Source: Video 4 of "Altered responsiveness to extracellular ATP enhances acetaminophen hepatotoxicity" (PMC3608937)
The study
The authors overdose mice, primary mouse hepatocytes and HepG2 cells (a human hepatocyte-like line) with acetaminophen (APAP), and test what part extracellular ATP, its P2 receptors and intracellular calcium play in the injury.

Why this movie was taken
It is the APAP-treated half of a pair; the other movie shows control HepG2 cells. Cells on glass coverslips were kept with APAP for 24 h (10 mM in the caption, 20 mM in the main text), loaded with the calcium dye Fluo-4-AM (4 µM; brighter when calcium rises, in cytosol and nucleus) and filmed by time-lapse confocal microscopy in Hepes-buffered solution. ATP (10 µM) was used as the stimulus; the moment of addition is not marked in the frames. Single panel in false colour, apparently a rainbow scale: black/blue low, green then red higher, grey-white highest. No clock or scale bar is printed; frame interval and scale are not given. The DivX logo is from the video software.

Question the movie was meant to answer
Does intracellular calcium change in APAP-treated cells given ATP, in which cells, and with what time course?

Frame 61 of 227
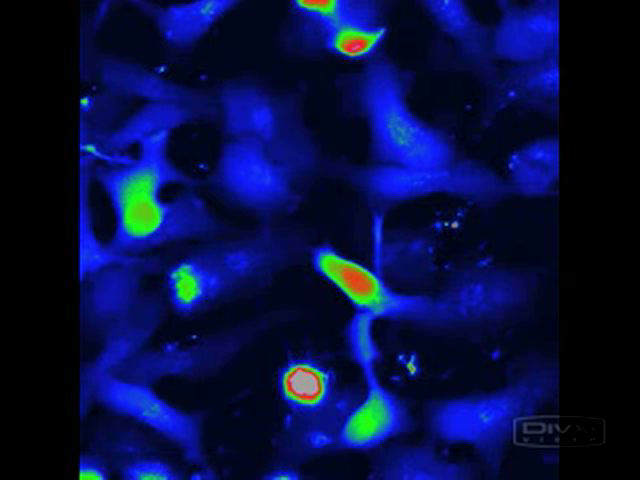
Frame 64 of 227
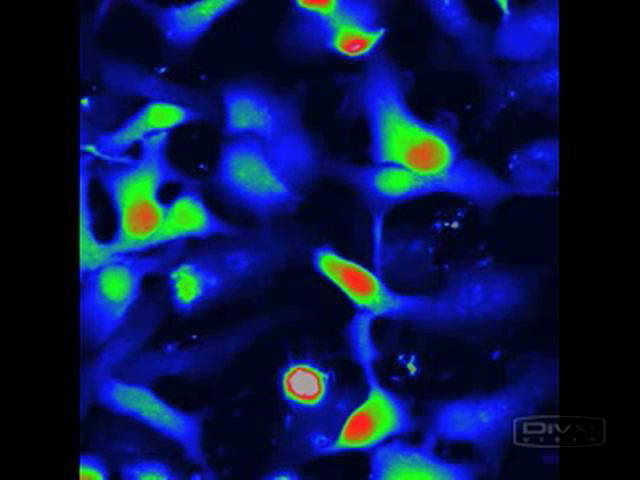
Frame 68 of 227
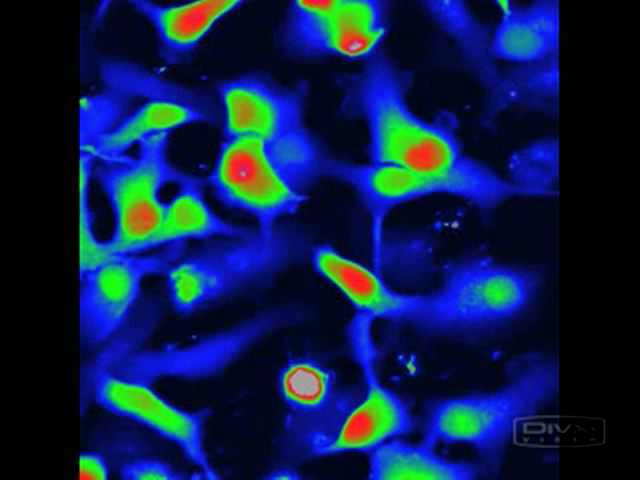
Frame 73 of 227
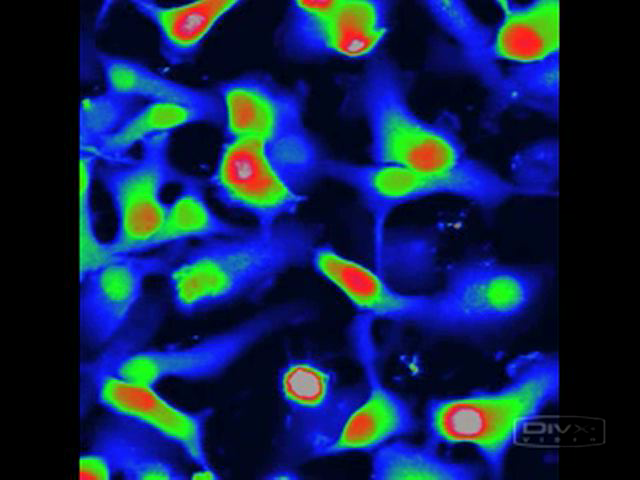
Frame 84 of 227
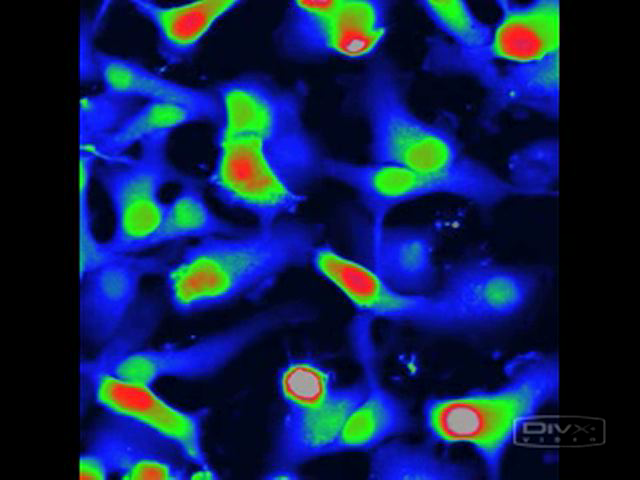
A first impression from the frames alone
Response delay may predict cycle length: early cells repeat faster, late cells slower, and distant cells in each class look roughly in phase. The notes call the cycling out of step, but the sheets suggest two loose groups. Cells that fire by about frame 64 brighten again near 103-110 and 139-151, and the upper-right cell again near 181-187, about 35-42 frames apart. Cells that peak near frame 73 brighten again near 116-125 and, for the lower-right and top-edge cells, near 174, about 45-50 frames apart. Members of a group lie far apart, while touching partners disagree, so coupling does not explain it. In IP3-driven oscillations, latency and period are both known to shorten with stronger stimulation. One cell-intrinsic variable, such as receptor number or IP3 sensitivity, could therefore set both here, and the apparent disorder could grow from a shared start. Only a few cells support this and peak times are read by eye.

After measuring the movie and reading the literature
Late-starting liver cells tend to cycle slower
In one movie of paracetamol-treated human liver-line cells given ATP, 6 of the 8 latest-starting cells took longer to reach a second calcium pulse than any of the 6 earliest, but the trend was not significant in the cells outside the first reader's own examples and was not seen in the untreated movie.

The tests that would settle this claim (repeat fields, several ATP doses, timed perfusion, an IP3 or receptor readout) cannot be run here, and several that could be run went against it. What remains is a moderate trend in one field.

When ATP reaches these paracetamol-treated HepG2 cells, the 21 traced cells used in the tests raise calcium over about 19 unique frames, roughly 19 seconds, and pulse again; 16 of the 21 show at least three peaks. I converted the false colour to an ordered scale and removed repeated frames. Drift is too small to create the pulses.

The six cells named by the first reader behave nearly as described, with first intervals of 32-38 file frames (early) and 42-47 (late). Of 19 cells with a clear second pulse, 6 of the 8 latest had a longer first interval than any of the 6 earliest; two did not, including the latest of all. Latency and interval correlate (rho 0.66, permutation p=0.0013), and a period measured without peak picking agrees (0.55, n=21).

Against this, two cells dropped after inspection weaken it (0.48 with them), the 13 unnamed cells alone give 0.45 (p=0.13), latency at 20% rise gives 0.37 (p=0.10), and the second interval gives 0.25. A stricter threshold gives 0.20-0.29, and automatic regions 0.27-0.72.

There are not two groups; start times are continuous. The early group's phase agreement is mostly explained by its common start (p=0.14), although a graded test leaves a small excess (p=0.02). Touching partners share second-peak time in 2 of 5 pairs, so local coupling is not excluded.

The cause is untested. Absence of spatial trends points to something inside each cell, but late cells differ mainly in a broader, slower-falling first pulse, and pulse height tracks neither delay nor interval. Slow clearance or injury fits as well as weak receptor drive. The control HepG2 movie shows no link, though its delays vary little; three hepatocyte movies cannot test it.

Fig. 4F of the source already plots out-of-step APAP traces, without comparing delay with period in the passages read. The nearest paper opened, on HeLa cells, describes cell-specific latency and frequency and links oscillation patterns to IP3 dynamics. This is a modest, single-field case of a known kind of behaviour.

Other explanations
1. Selected cells, small sample, peak-picking (0.3). For: named six 0.94 v unnamed 0.45, p=0.13; threshold dependence; post hoc exclusions. Against: autocorrelation period needs no peak picking; leave-one-out 0.60-0.78.
2. Slow calcium clearance, dye load or injury broadens pulses and delays half-rise, without receptor differences (0.25). For: width and fall time track latency; 20%-rise latency is a weaker predictor than 80%. Against: baseline brightness does not track interval.
3. Staggered ATP arrival (under 0.1). No spatial trend in latency; no perfusion marker to exclude it.
4. General slowing with time. Against: mean first, second and third intervals 38.8, 40.7, 39.7 frames in 11 cells.
5. Coupling. No general clustering; nearest neighbours' intervals differ no less than chance (15.1 v 10.7 frames). But 2 of 5 touching pairs share timing, so local coupling is not excluded.
6. Repeats, drift, palette. Repeats removed; jumps small. The palette conversion preserves order but flattens weak traces and saturates bright ones, so small peaks are uncertain.
7. In-phase groups as a separate fact: common onset mostly suffices.

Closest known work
PMC3903530 (opened in passages), nearest: HeLa cells given histamine. States that single cells have characteristic, reproducible amplitude, frequency and first-rise latency (calcium 'fingerprints') and ties oscillation patterns to cell-specific IP3 dynamics (PLC-beta1 and beta4). Same: intrinsic cell-to-cell variation. Differs: agonist and cell; no latency-period plot in the passages read. Left as new: only a moderate latency-interval trend in one APAP HepG2 field.
PMC10754692 (opened in passages): model with HEK data, distinguishing first-spike time from later intervals; theory, not HepG2.
PMC6180170 (opened in passages): mouse liver lobule waves and neighbour coupling; no latency-period test seen.
PMC4580325 (opening only): cell density alters oscillation in HeLa and HEK cells.
Memory leads, not opened: Berridge 1994 on latency v period in blowfly salivary gland (not returned by); Rooney, Sass and Thomas 1989 on single hepatocytes.

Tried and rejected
Two discrete groups: latencies are continuous. Early group in phase beyond common onset: not supported (p=0.14), though the graded statistic was p=0.02. Amplitude, baseline brightness, position: no effect. Progressive slowing: none. Automatic regions: same sign but unstable, some lying on processes, an edge or the logo area. Control: no link. Hepatocyte movies: no independent cycles. First registration run failed on a software argument and was redone.

